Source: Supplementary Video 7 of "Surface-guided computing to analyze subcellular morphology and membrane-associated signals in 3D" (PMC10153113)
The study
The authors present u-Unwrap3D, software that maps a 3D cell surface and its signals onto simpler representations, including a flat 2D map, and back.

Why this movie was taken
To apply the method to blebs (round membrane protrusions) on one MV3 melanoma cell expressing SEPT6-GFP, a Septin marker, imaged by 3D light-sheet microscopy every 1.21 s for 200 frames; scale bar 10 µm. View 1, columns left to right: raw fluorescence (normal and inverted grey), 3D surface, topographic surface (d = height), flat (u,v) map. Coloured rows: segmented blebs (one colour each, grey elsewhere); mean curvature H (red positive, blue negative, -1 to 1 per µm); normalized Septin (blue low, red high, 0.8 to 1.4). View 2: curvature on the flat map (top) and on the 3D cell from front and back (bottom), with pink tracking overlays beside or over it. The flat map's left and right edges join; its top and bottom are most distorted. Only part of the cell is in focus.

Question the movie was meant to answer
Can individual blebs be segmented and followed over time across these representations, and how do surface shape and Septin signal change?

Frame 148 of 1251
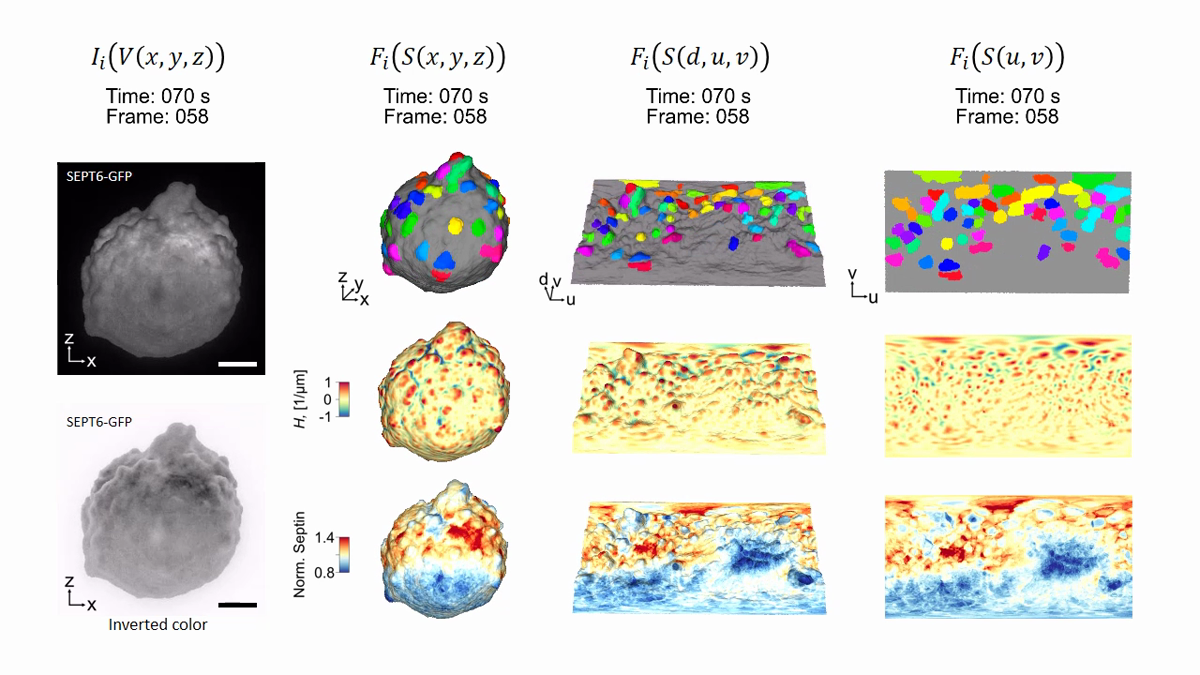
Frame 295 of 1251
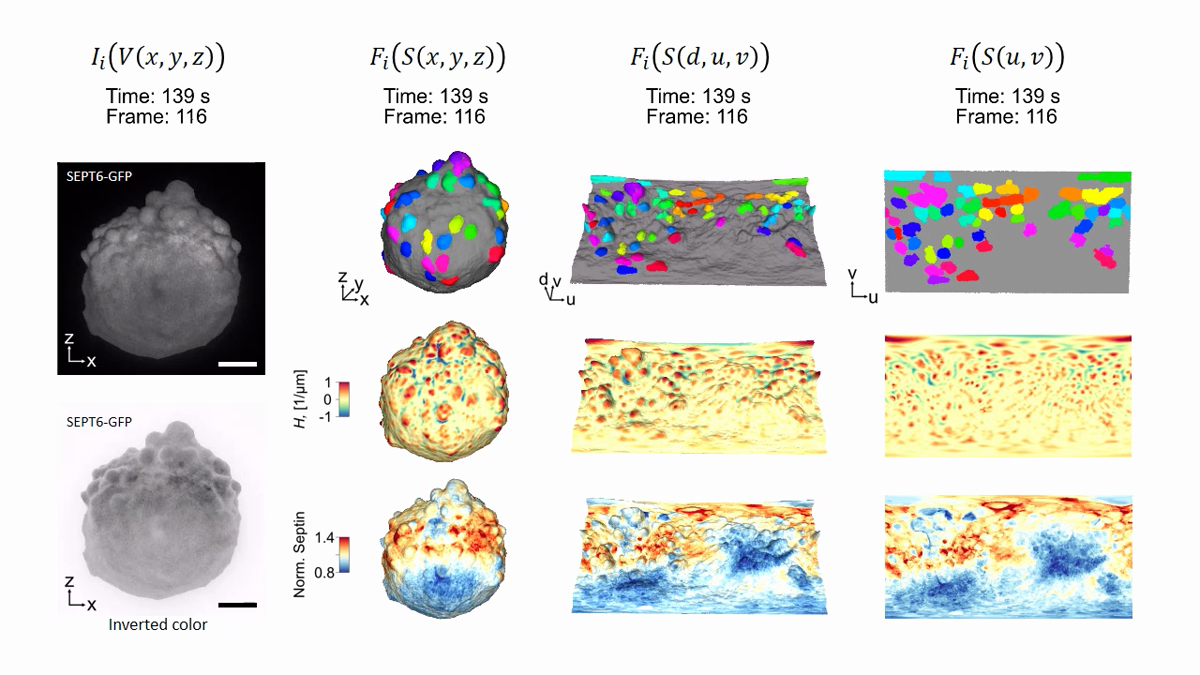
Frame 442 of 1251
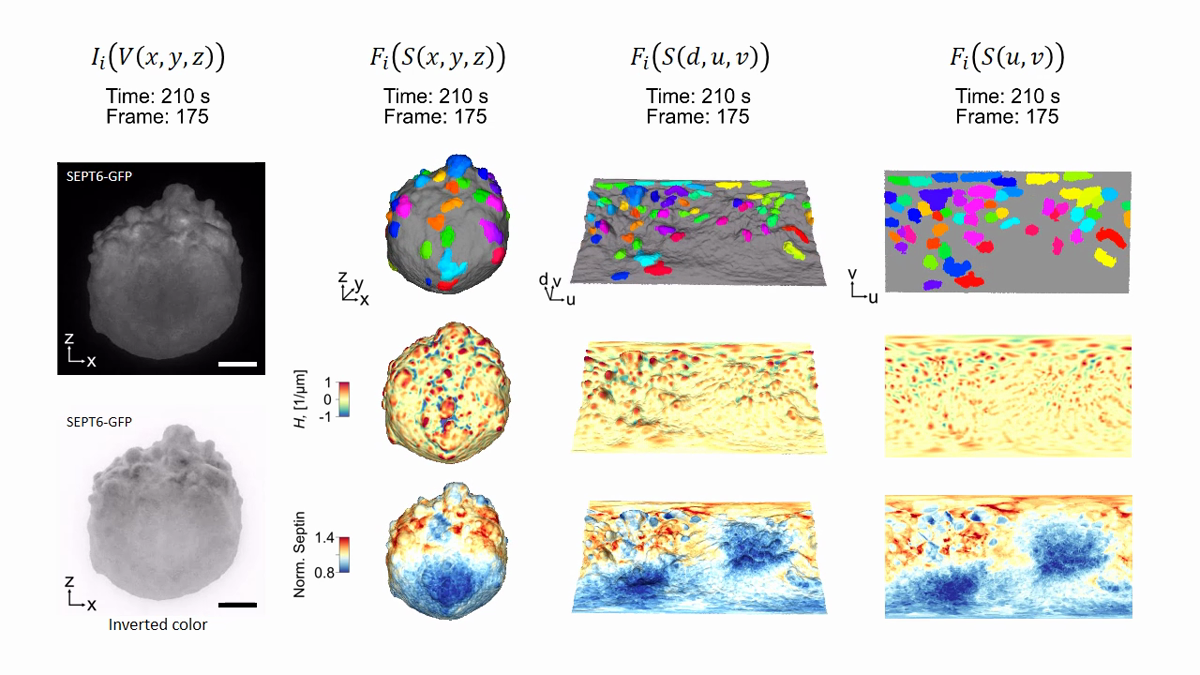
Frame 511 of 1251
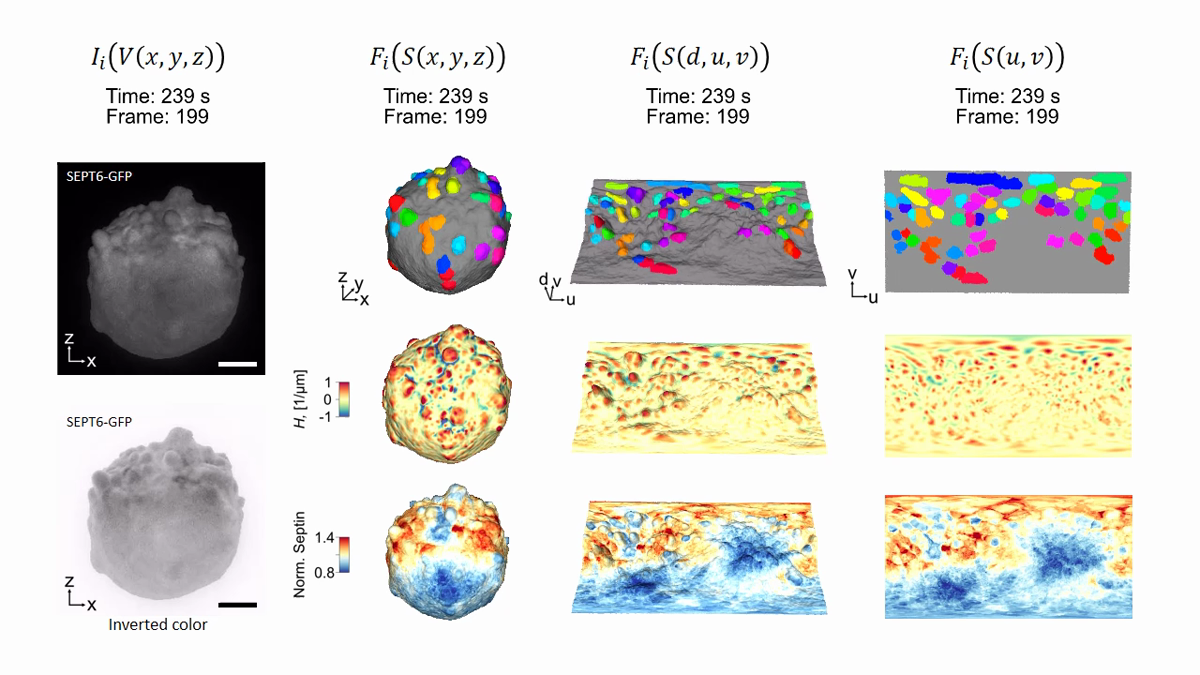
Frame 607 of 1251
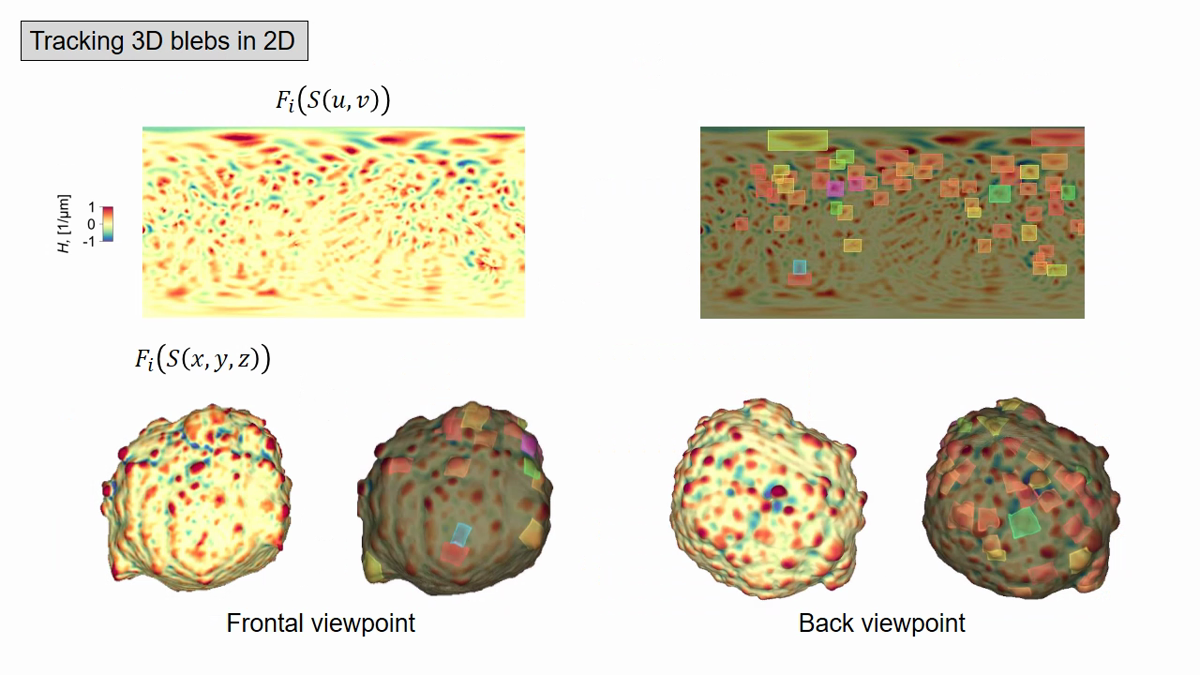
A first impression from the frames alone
Near-synchronous burst of large round blebs as the Septin-rich patch breaks up. The cell carries a broad Septin-rich patch and many small crown bumps until about 100-112 s. At 139-143 s, conspicuous separate round domes stand at the pole and on both shoulders at once, and the Septin patch has broken into spots and strands. By 158 s the shoulder domes are less prominent. Independent local detachments need not coincide across the crown, so this could be a brief rise in cell-wide pressure or a global drop in membrane-cortex attachment. Loss of the assembled Septin patch could be a cause, a consequence or a coincidence. One event cannot establish synchrony or order.

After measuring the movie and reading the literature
Brief cluster of large blebs, possibly coincidence
In one melanoma cell, four blebs on the visible outline, two of them unusually large, swelled within about 5 seconds near 140 seconds; no clear pulse was found over the rest of the surface, and a bright Septin patch had already been fading for about half a minute.

One MV3 melanoma cell carries blebs over its upper crown. The first reader saw several large ones appear together at 133-158 s while a bright Septin patch broke up, and suggested a cell-wide pulse. What cannot be tested here comes first: there is one event in one cell, no pressure, calcium or myosin readout, no cell volume, no septin inhibition. Any cause is inference.

The burst is seen. Between frames 295 and 298 a dome swells beside the pole and bumps grow on both shoulders. Four of 80 outline bleb events start within about 5 s. It is the largest outward step in the raw outline, though only second in the View 1 3D outline, and outline area peaks at 144-147 s. Two time points pass in that step, so it looks slightly more abrupt than it is. Lower-body texture stays ordinary, which argues against a stage jump.

Whether it is coordinated is mixed, leaning no. Against: crown sectors are on average uncorrelated, bleb starts are not clustered, and curvature over all sides of the upper cell shows no significant synchrony (p=0.56) or peak (p=0.25). Segmented bleb area and number do not rise. For: outline gain in 10-15 s windows near 140-144 s beats most shuffles (p=0.005-0.024 raw, 0.001-0.10 in 3D), View 2 outlines give p=0.044-0.048, and two sector pairs correlate in one outline type (right-pole p=0.01 in 3D, left-right bumps p=0.04-0.06 raw). The windows were chosen after seeing the event. The shuffle test misses two coupled sectors, so a weak shared drive stays possible.

The Septin patch was already going. It starts shrinking at about 108 s, is half gone by 117 s and more than 70% gone before the burst. A strong outward step at 80 s left it intact, and after 160 s outward growth fell back though the patch did not return. An earlier dip near 35 s recovered. The pole bleb arose in a Septin-poor region.

The nearest known work is the source paper: it averages 545 blebs from this cell, with Septin falling in expansion (Figure 4; text). That alignment hides timing between blebs. A review describes independent blebbing in melanoma M2 cells and fast pressure sharing in others. What is left as new is the timing of one cluster. The three other movies opened contain no blebbing series.

Inference: overlapping local cycles, about 65%; a weak shared drive, about 18%. Several cells with a calcium or myosin reporter would decide.

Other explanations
1. Brief rise in cell-wide drive, pressure or contractility (about 18%, inferred; mechanism untested). For: 4 sites within about 5 s at pole and both shoulders; outline window tests. Against: no significant pulse in u,v curvature or segmented area; sector correlations average near zero; the effect is only in outline views.
2. Loss of the Septin patch weakens the cortex and lets larger blebs form (about 8%, inferred; untested). For: loss comes first; outward rate is higher at 105-160 s. Against: 80 s step without loss; rate returns to about 36 after 160 s with the patch still lost; the patch dip near 35 s has no comparable burst; the pole bleb is not on the patch.
3. Blebbing breaks up the Septin (about 5%, inferred). For: the paper's average Septin dip during expansion; the patch fell around the 108 s step. Against: more than 70% of the loss came before the 140 s burst.
4. Imaging or display artefact (under 5% for the burst). Two time points per kept step exaggerate abruptness, but lower-body texture is ordinary and blebs appear in raw, 3D and View 2 outlines. The Septin map is normalized to mean whole-cell Septin; depth contrast and colour saturation limit absolute values.

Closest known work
Nearest: PMC10153113 (opened), same cell, average Septin dip in expansion and gain in retraction over 545 events. Left as new: only the timing of one cluster of blebs and one patch's loss in that cell. PMC3989058 (opened passages, review): in melanoma M2 cells interfering with blebs in one part leaves others unaffected, while in other cell types pressure relaxation reduces blebs elsewhere; same local-versus-global question, but no perturbation here. PMC10753850 (opened passages, commentary on Weems and colleagues): blebs enrich Septins, and forchlorfenuron did not prevent bleb formation; no burst timing. PMC4632591 and PMC7817837 (search abstracts only): oscillatory blebbing; calcium rise in expanding blebs. Charras 2005 was not found in the search and not opened.

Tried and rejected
The local-bump baseline (angular opening) gave left-right r 0.39-0.44 raw but 0.11 in 3D; it also distorts the two-domed pole, so it is reported but not relied on. Rigid-motion correction from the lower arc gave strong apparent synchrony, p below 0.001, peaking at 21 s; rejected because extrapolating lower-arc noise to the crown adds a shared signal to every sector. The 3D start-up jump at frame 1 to 4 was excluded. Time was first linear in video frame; labels were then read and repaired where digits 4 and 1 were confused.

